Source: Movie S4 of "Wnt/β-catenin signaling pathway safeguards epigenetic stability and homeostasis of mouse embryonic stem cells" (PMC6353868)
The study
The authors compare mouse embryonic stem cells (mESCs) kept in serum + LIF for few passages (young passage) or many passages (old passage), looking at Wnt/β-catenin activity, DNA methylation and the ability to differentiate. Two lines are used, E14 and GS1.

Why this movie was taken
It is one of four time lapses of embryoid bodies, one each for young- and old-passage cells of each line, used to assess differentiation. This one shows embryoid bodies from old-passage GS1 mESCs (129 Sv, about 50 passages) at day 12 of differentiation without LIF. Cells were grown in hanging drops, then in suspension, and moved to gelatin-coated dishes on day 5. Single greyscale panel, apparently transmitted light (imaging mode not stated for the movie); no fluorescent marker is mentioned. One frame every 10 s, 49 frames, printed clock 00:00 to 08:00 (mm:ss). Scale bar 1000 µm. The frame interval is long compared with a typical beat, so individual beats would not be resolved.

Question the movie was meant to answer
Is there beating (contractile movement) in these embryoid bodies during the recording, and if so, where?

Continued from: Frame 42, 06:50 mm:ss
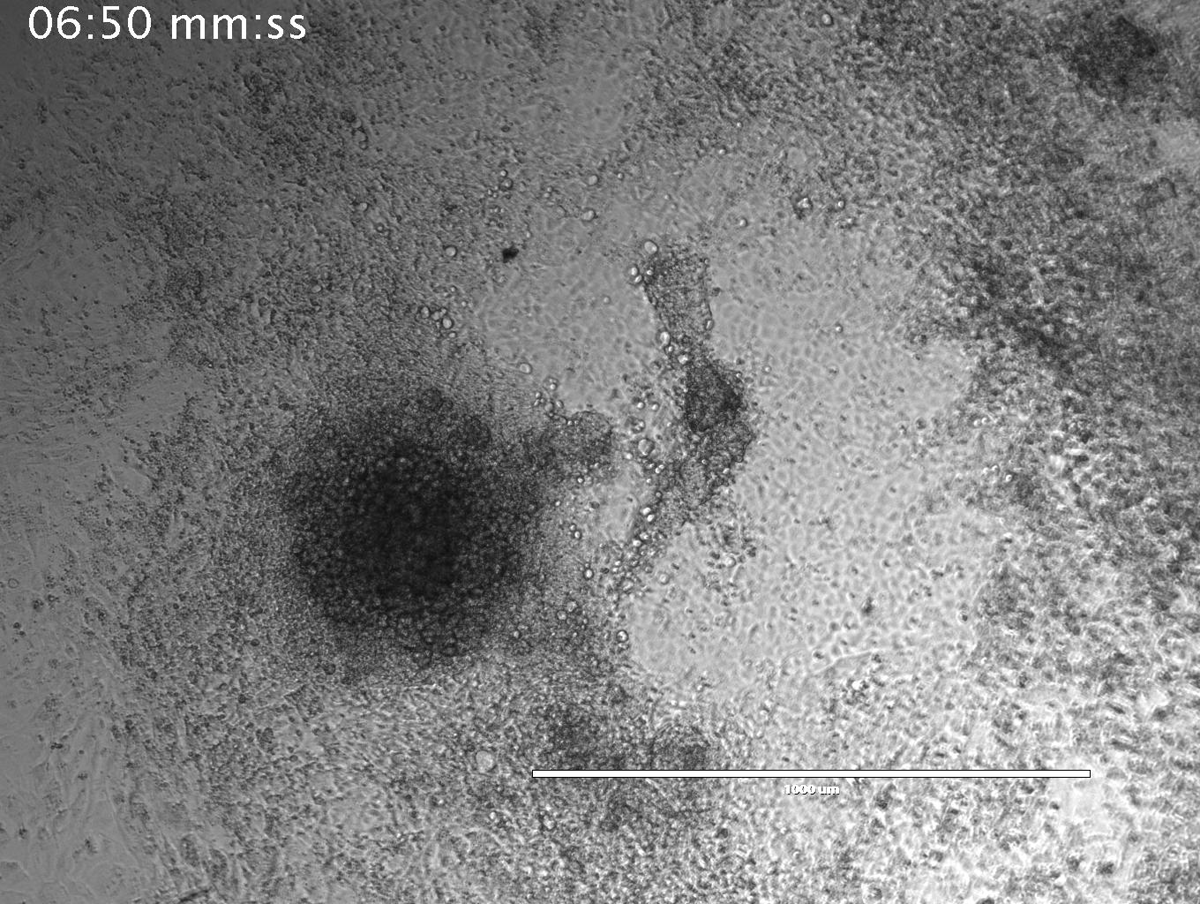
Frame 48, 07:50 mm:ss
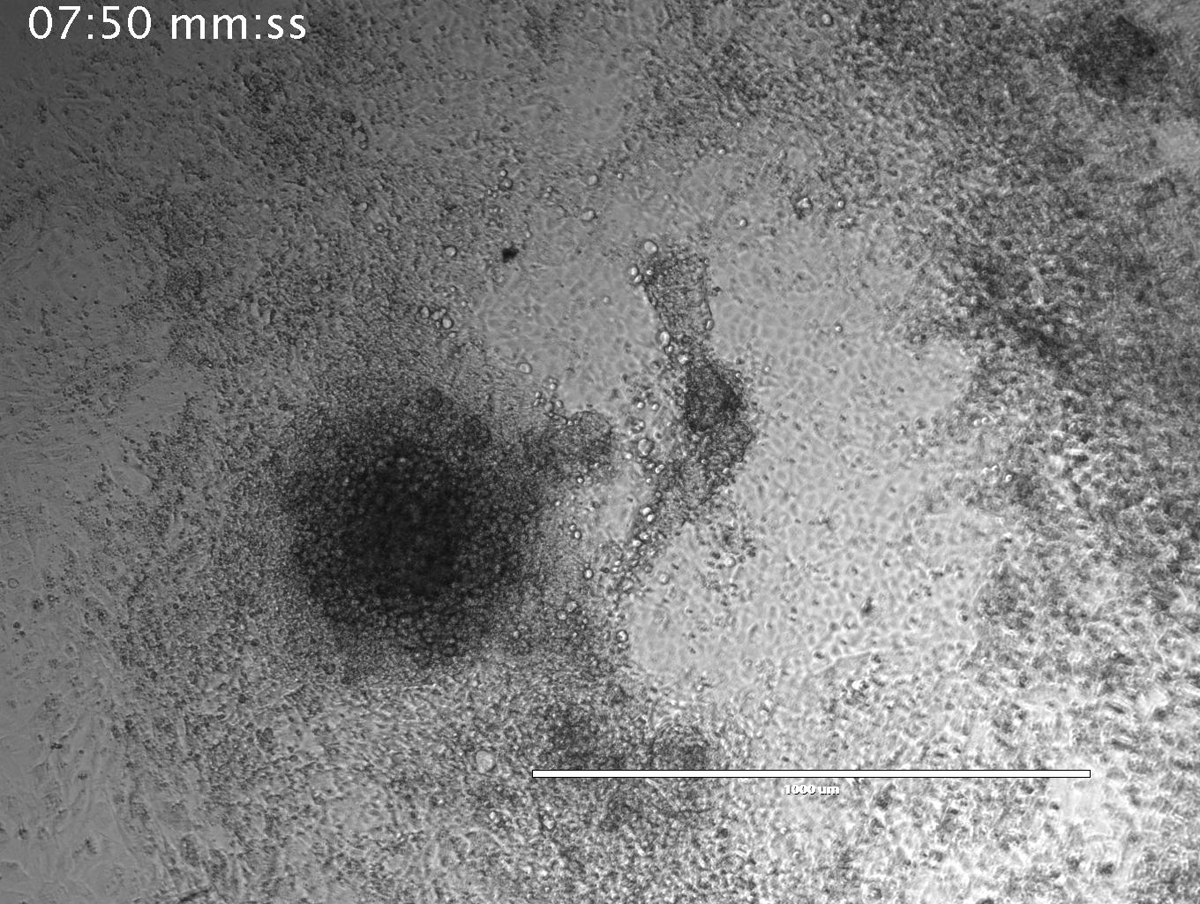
The outgrowth ends an eighth minute without visible contraction: the ridge, the side lobe, the rounded cells and the small dense clumps keep their positions. With 48 still samples, the rough 95% limit on the share of time a patch is visibly displaced falls to about 6%, if phases are independent.

The compact core is as quiet as the tissue around it. Its side facing away from the lobe, its lobe side and its centre all move together to within about 0.2 µm between snapshots, although a patch shortening by even 1 µm should stand out among the bright surface cells. The steady bridge to the lobe agrees with this. A core that held a beating layer of cardiomyocytes would be expected to shift these cells back and forth, as happens in the beating body from young-passage cells of the same line filmed at the same interval. What could still escape is a focus too deep or too weak to move the cells above it, or one silent at this time. Calcium imaging or a cardiac marker in sections would test that.

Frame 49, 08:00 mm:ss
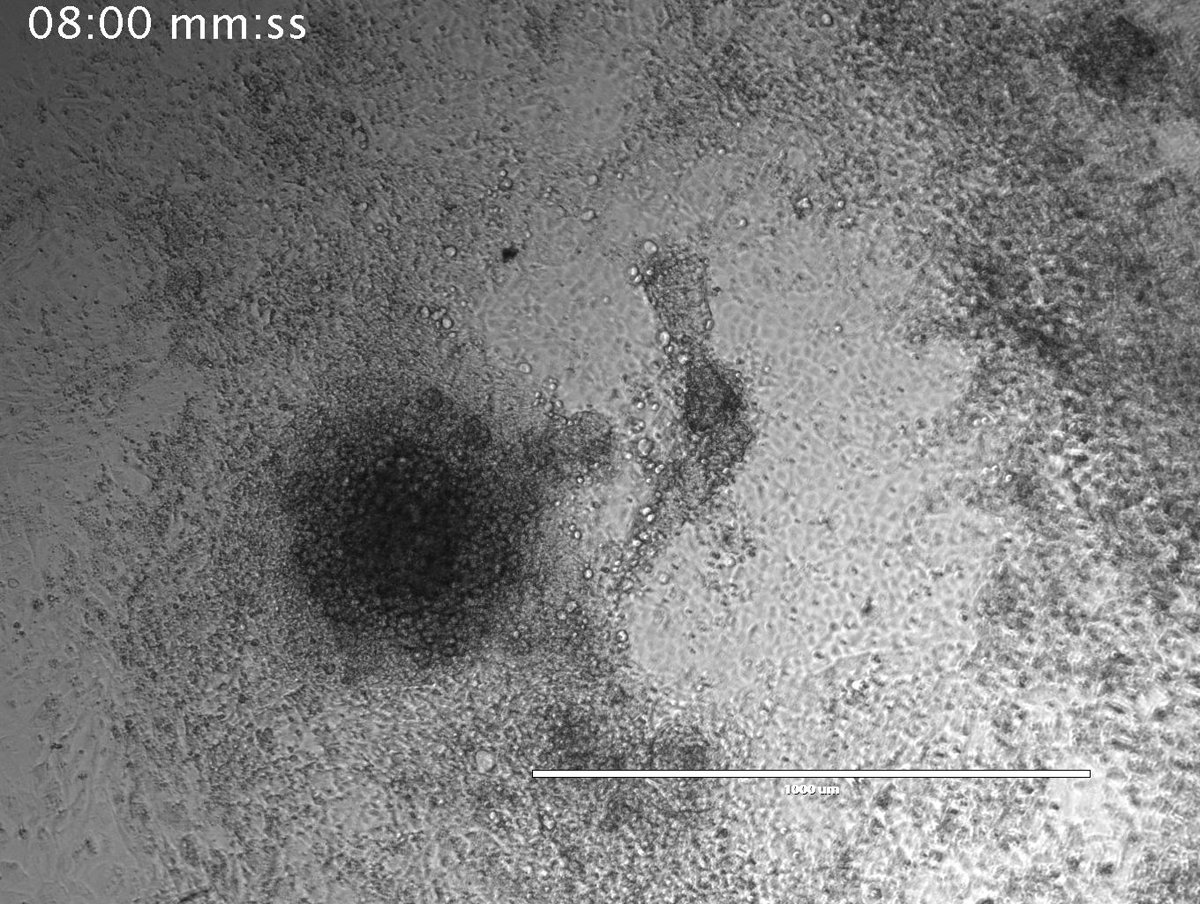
The outgrowth ends the recording without contracting. Over these last 10 seconds, cells in the thin sheet, the thicker tissue beside it and the compact core all keep their positions to about 0.15 µm or better, and the fine strand and the border between the layers are neither pulled nor slackened.

Across 49 snapshots no region, the core included, shortens and relaxes, so sustained beating by a sizeable patch is unlikely anywhere in this field. In the beating body from young-passage GS1 cells, filmed at the same 10 s interval, a patch is displaced by more than 1 µm in about two thirds of the intervals, so this sampling is able to reveal beating without resolving its rate. These old-passage cells have still formed varied sheets, piled ridges and multilayers, so lack of beating is not failure to differentiate. Cardiomyocytes may be absent, few, immature or silent. Separating these would need cardiac troponin staining and calcium imaging, and counts over many young- and old-passage bodies to test the effect of passage.

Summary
Without LIF, the aggregated cells left self-renewal and, by day 12, had formed a compact core about 400 µm across, thick multilayers, an epithelial-looking sheet and elongated, perhaps mesenchymal cells. If cardiomyocytes form in such bodies, pacemaker activity, calcium release and gap junctions should make a coupled patch shorten together and pull on its neighbours.

From 00:00 to 08:00 this architecture persisted and nothing contracted and relaxed. The sheet, thick tissue, ridge, side lobe, small dense clumps, far aggregate and compact core moved together to within about 0.3 µm between snapshots. The whole field, far aggregate included, slid about 7.5 µm in one direction, mostly before 04:00; because it moved as one, this is dish or stage drift, not tissue shortening.

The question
The movie shows no beating anywhere in the field, and the compact core is no exception. A shift of 1 µm in a small patch of the core should have been seen. The authors' legend likewise reports no beating embryoid bodies from old-passage cells at this stage.

The companion movies show that 10 s sampling can reveal beating, though not its rate. A local patch is displaced by more than 1 µm in 32 of 48 intervals in the young-passage GS1 body and in 26 of 30 in the young-passage E14 body, but in none of 48 here and none of 30 in the old-passage E14 bodies. Sustained beating by a sizeable patch is therefore unlikely. A rare, brief beat, a focus too deep to move the cells above it, or silent cardiomyocytes could still be missed. One field per condition cannot by itself establish an effect of passage, and the movie reports neither Wnt activity nor DNA methylation.

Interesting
First, once the common drift is set aside, a few places creep slowly and without rebounding: the thick middle of the ridge, partly toward the core, and a part of the thick tissue beyond the sheet, each by about 2 µm in 8 min, or roughly 15 µm per hour. That pace suits cell migration or relaxing actomyosin tension. Confidence is low, since small focus changes can shift raised tissue sideways. Longer imaging at several focal planes, with and without a myosin II inhibitor, would test it.

Second, the bright rounded cells on and beside the ridge keep their outlines and places for 8 min. This gives no support for active apoptotic blebbing or for cells detaching, and leaves cells already dead, loosely held or paused in mitosis. A death dye with a DNA label would separate these.

Third, the compact core persists beside a flat sheet, suggesting regional differences in adhesion or lineage, perhaps with residual undifferentiated cells inside. I am confident of the architecture, not of its cause. Sections stained for OCT4, E-cadherin, lineage markers and cardiac troponin T, in matched young- and old-passage bodies, would test this.

